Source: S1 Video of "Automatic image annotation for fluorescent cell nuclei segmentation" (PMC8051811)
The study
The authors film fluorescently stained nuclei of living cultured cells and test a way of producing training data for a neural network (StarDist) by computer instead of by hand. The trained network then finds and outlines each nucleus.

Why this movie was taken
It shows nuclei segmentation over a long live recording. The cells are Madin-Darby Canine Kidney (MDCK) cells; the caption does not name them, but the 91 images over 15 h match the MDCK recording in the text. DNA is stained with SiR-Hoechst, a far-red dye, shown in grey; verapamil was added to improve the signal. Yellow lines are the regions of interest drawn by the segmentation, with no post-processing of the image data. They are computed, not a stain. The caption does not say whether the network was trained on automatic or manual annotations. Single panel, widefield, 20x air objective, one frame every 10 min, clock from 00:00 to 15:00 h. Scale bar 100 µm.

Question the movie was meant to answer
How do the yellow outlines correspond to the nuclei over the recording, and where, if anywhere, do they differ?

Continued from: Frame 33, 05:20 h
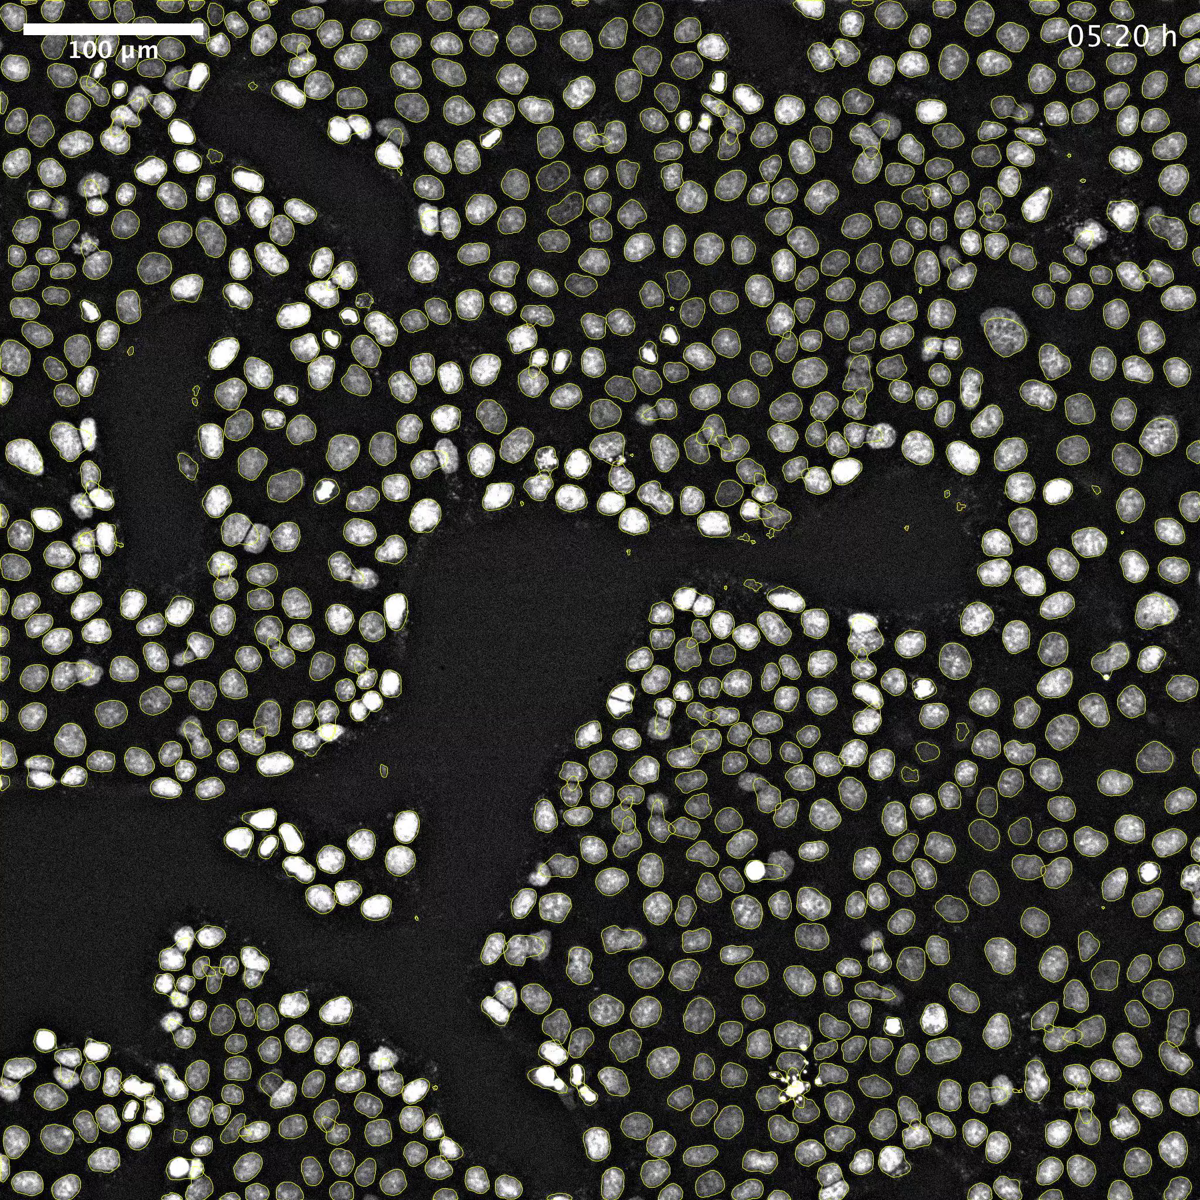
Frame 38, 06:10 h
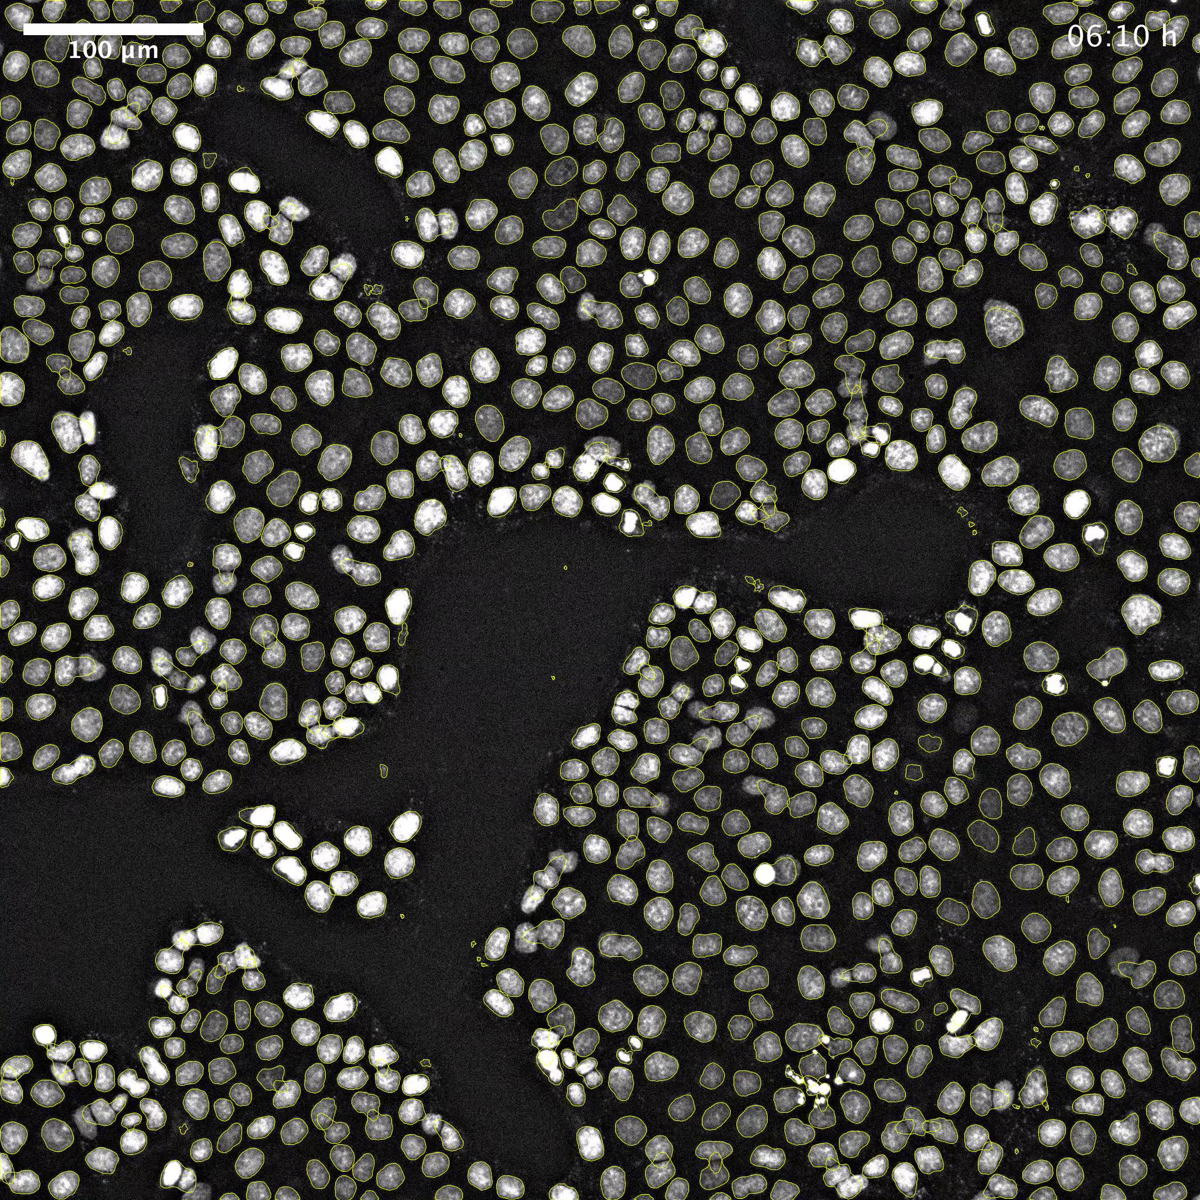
The epithelium has all but closed two of its smaller gaps. Nuclei now line both sides of a narrow, speckled strip where the upper-right gap lay, and the gap at the lower island's lower-right edge is gone; the wide central and lower-left gaps stay open.

Several cells are in mitosis around the right end of the central gap, at both the free edge and in the tissue just behind it. On the gap's upper edge, one nucleus condenses by 05:30 and is two chromatin bodies by 06:00. Beyond the gap's right end, two nuclei pass from speckled chromatin to compact figures by 05:40 and 05:50. Neither has split by 06:10, so they are probably still in prometaphase or metaphase, when chromosomes are being attached and aligned. The remaining very large nucleus is now more coarsely speckled, probably entering prophase.

Outlines around these two figures include a dark rim, so condensation does not always improve the fit. Two daughters separately outlined at 05:20 now appear to share one dumbbell-shaped contour.

In the lower island, the apoptotic clump has broken into bits around a dim nucleus, while the round bright body stays intact. In the interior of the upper island, a tiny, very bright body appears by 05:50 and enlarges by 06:10, probably condensing chromatin of another dying cell.

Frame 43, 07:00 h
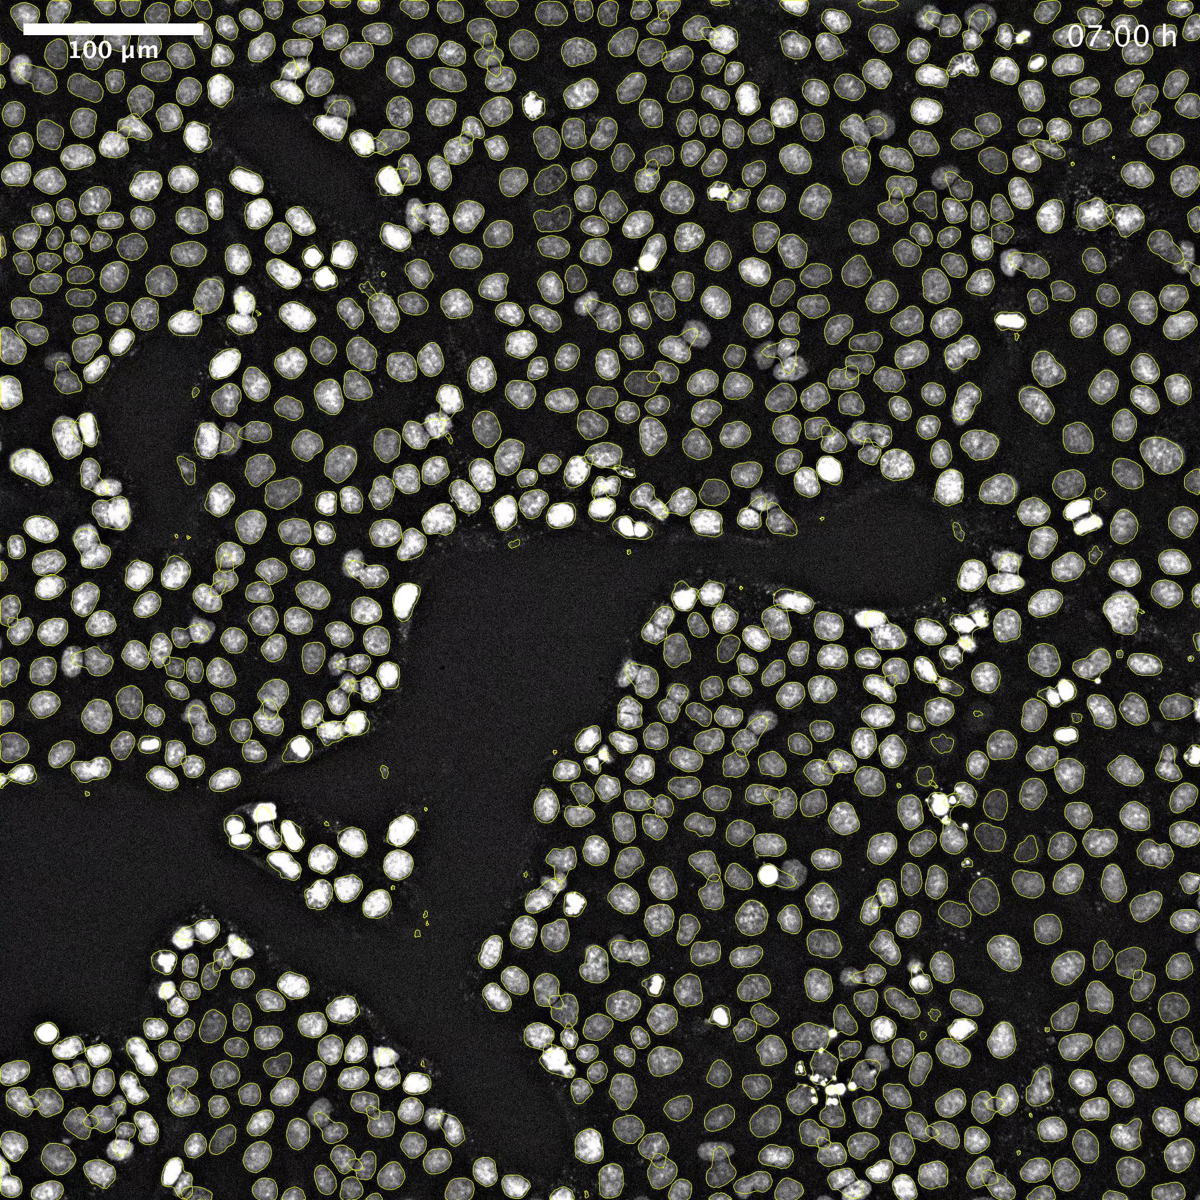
Mitosis is still adding nuclei across the islands, while another cell in the lower island probably dies. Beyond the central gap's right end, close pairs of bright bodies now lie where the two condensed figures were, so both cells have probably reached anaphase or later. Above them, the remaining very large nucleus has entered mitosis too: it is coarsely speckled at 06:20, condenses by 06:30 and forms a bar by 06:50 that has not split by 07:00, as expected of a metaphase plate seen edge-on. Like the plate of the first large nucleus it is nearly twice the usual size, which again suggests extra DNA in a cell that still cycles. In the left island, a bar at 06:10 is two plates by 06:20, and their daughters have dimmed by 07:00, fitting rapid decondensation.

In the right part of the lower island, a very bright body appears by 06:20 and is breaking into a ragged cluster of fragments by 06:50, probably apoptotic karyorrhexis. The bright body in the upper island has kept enlarging. The older fragments and the round bright body persist, so dead chromatin lingers for hours.

The bar and most separated daughters carry their own outlines, but fragments and overlapping nuclei remain unreliable. The left and upper-left gaps keep shrinking, and the widest stay open.

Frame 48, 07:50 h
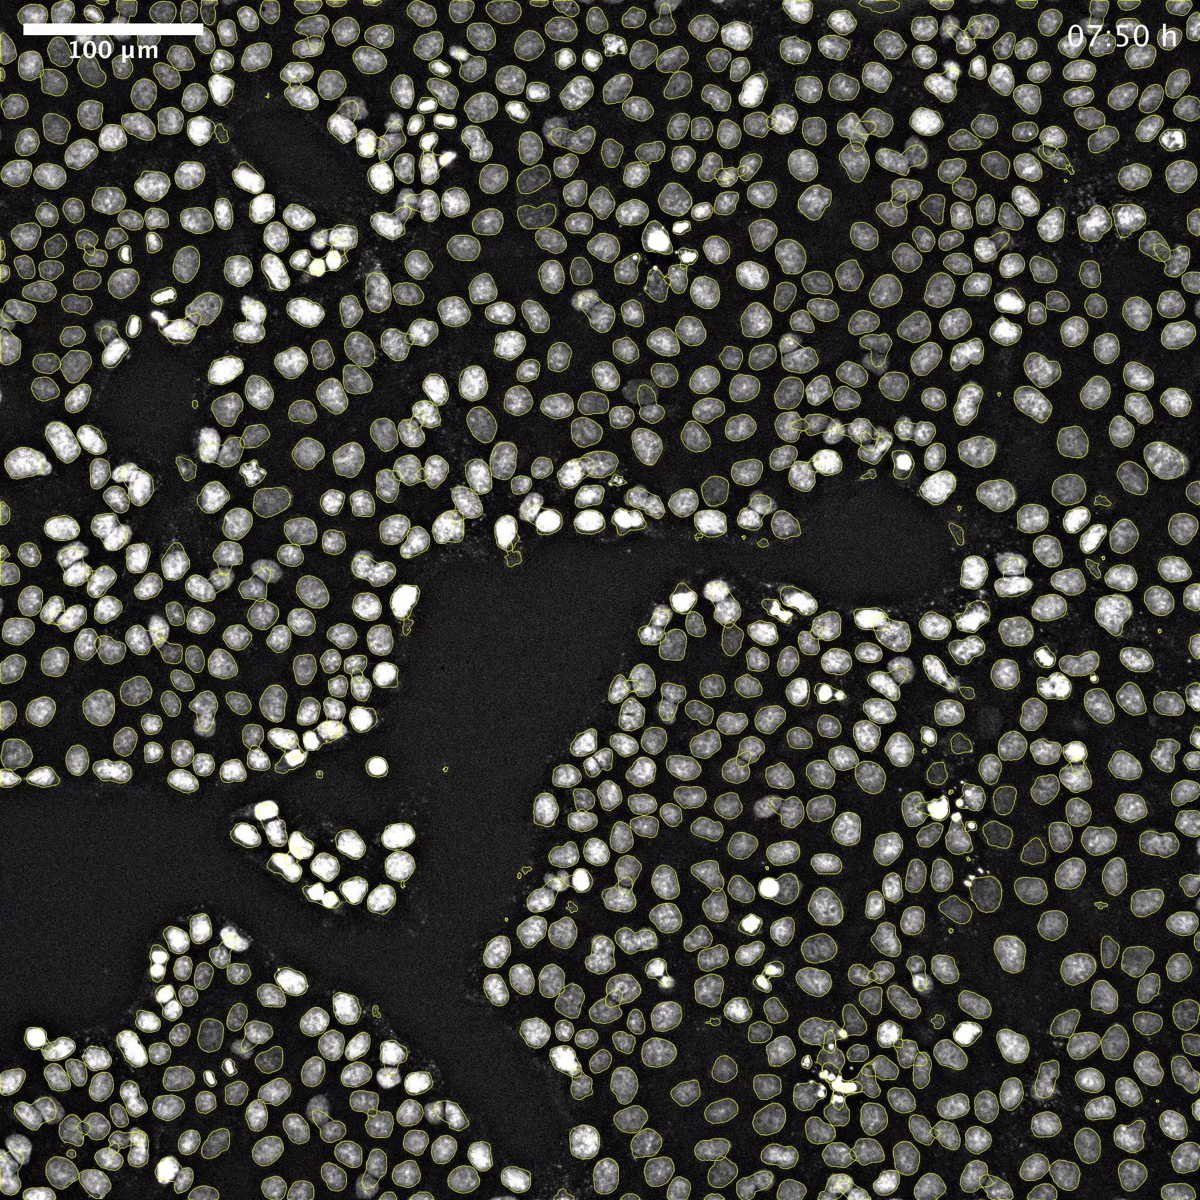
Cells around the left gap are dividing in a loose cluster while the epithelium narrows the gap's lower end, where nuclei from the left rim advance toward the opposite edge. Just above this gap, two cells have compact plates by 07:30 and two chromatin bodies by 07:40. A neighbouring nucleus forms a plate by 07:50. The clustering could be chance, or these cells could have more room to spread and cycle. The metaphase plate of the second very large nucleus has also segregated, separating at 07:10 into two bodies that lie well apart by 07:20, so both of the largest nuclei have now divided.

In the upper island, the enlarged, compact bright body now has bright satellites, suggesting karyorrhexis, although nearby mitotic daughters could contribute. Older fragments and the round body persist in the lower island. A bright sphere lies beside the small cluster's left tip only at 07:40, and one of the same size lies between the left island and the cluster only at 07:50. Such jumps suggest a dead cell drifting in the medium rather than one migrating.

The sphere and most daughters carry single outlines, but some condensed chromosomes are enclosed with a dark rim, and fragments remain ambiguous. The large central gap stays open.

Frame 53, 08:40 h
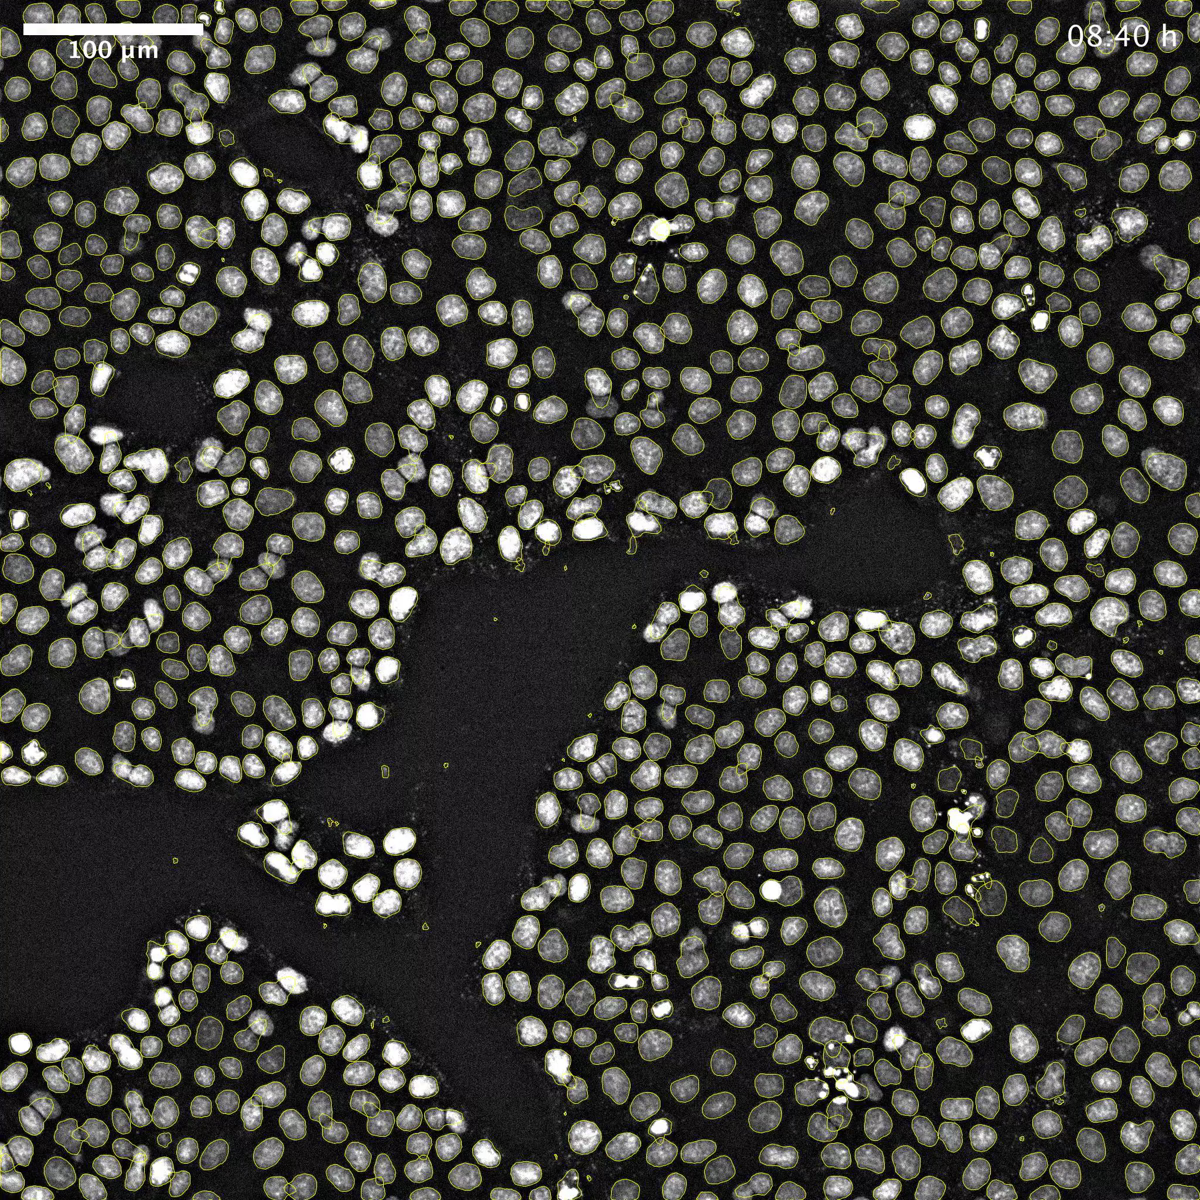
Cells are still dividing around the left gap, and the epithelium is shrinking that gap from its rim, as nuclei along the lower edge move inward. The plate seen above the gap at 07:50 has segregated by 08:00, and its daughters dim by 08:40. To the gap's right, another nucleus goes from clumped chromatin at 07:50 to a plate by 08:00 and two bodies by 08:20. Farther right, a plate at 08:20 has split by 08:40, while a nearby coarsely clumped nucleus is probably in prometaphase.

In the right part of the upper island, beside the daughters of the second very large nucleus, a nucleus that looks ordinary at 07:50 is smeared at 08:00 and in bright fragments by 08:10, probably apoptotic karyorrhexis completed within about 20 minutes. The bright sphere is gone from beside the small cluster at 08:00, when a similar body lies across the central gap, only to vanish too, which fits a loose, floating dead cell.

Separated daughters generally gain individual outlines, but one probable early anaphase above the left gap still shares a contour, and fragments remain ambiguous. The central gap stays open.

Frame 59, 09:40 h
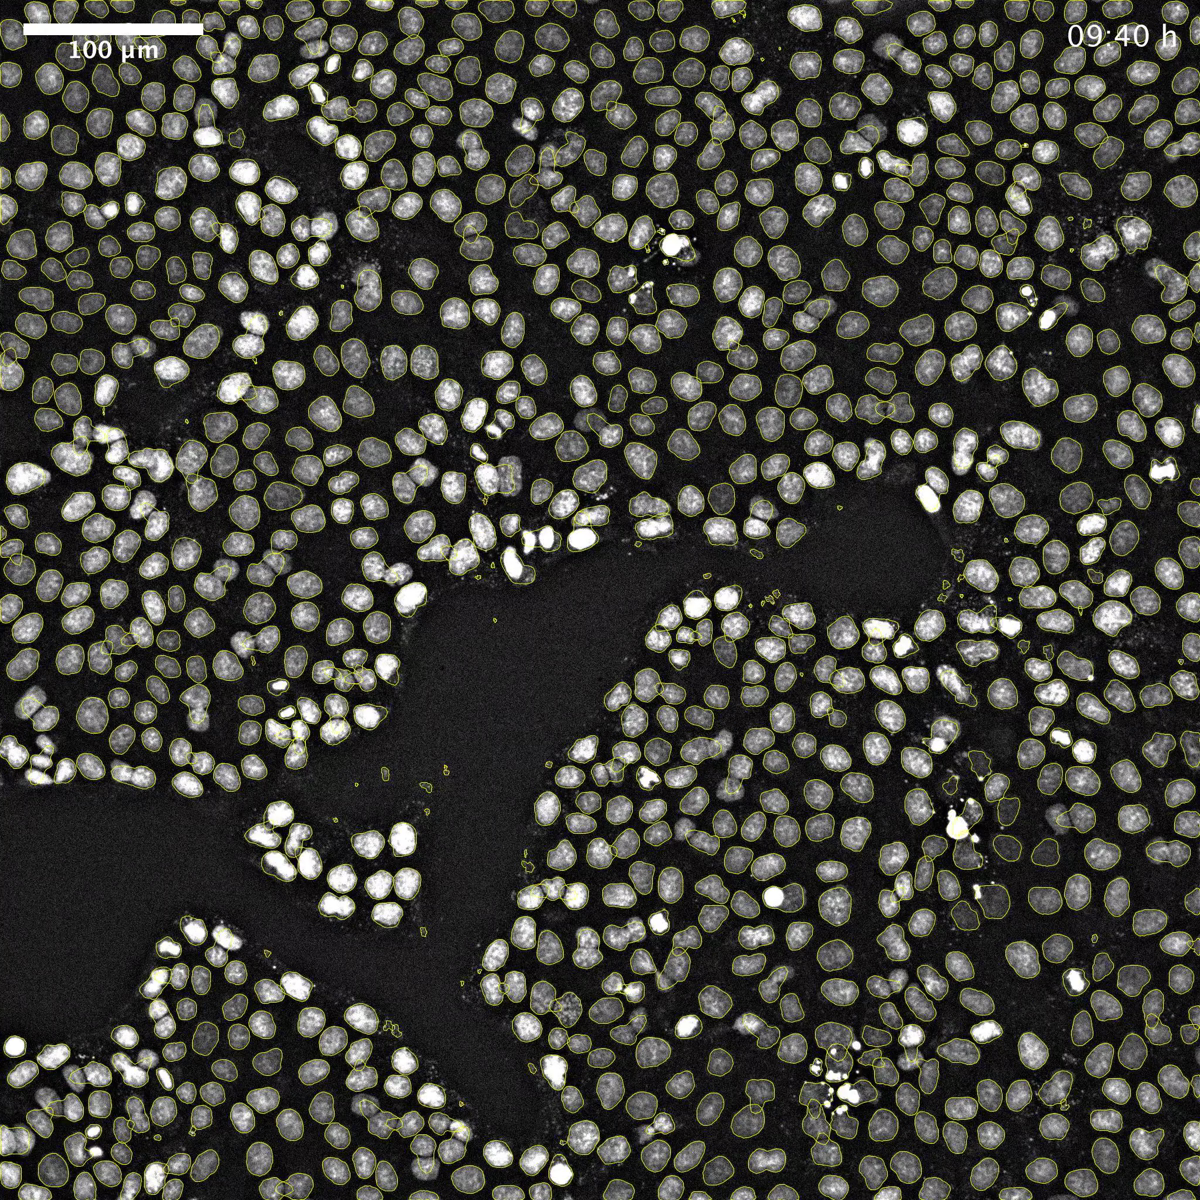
The epithelium is closing its smaller gaps faster than the central one. At the left gap, nuclei along both rims converge, and about two thirds of the space left at 08:40 is gone by 09:40; the small upper-left gap shrinks by as much. The rim cells are probably crawling inward, perhaps with an unlabelled actin cable drawing in the edge.

Mitosis continues just above and to the right of the left gap. In the left part of the field, one speckled nucleus condenses by 09:10 and is two bodies by 09:20. A second, nearer the central gap, is speckled at 09:10, a plate at 09:20 and split by 09:30. The irregular figure seen to the right of the left gap forms a plate by 08:50, splits by 09:00, and its daughters are dimmer ovals by 09:40.

In the upper island, the dead chromatin keeps one large, compact bright core throughout, while its smaller satellites shift and some lie against neighbouring nuclei, so the remains stay together for hours; the older round body and fragments persist in the lower island.

Most daughters get separate outlines, but a condensed figure on the central gap's upper edge is enclosed with a dark rim before it splits by 09:30.

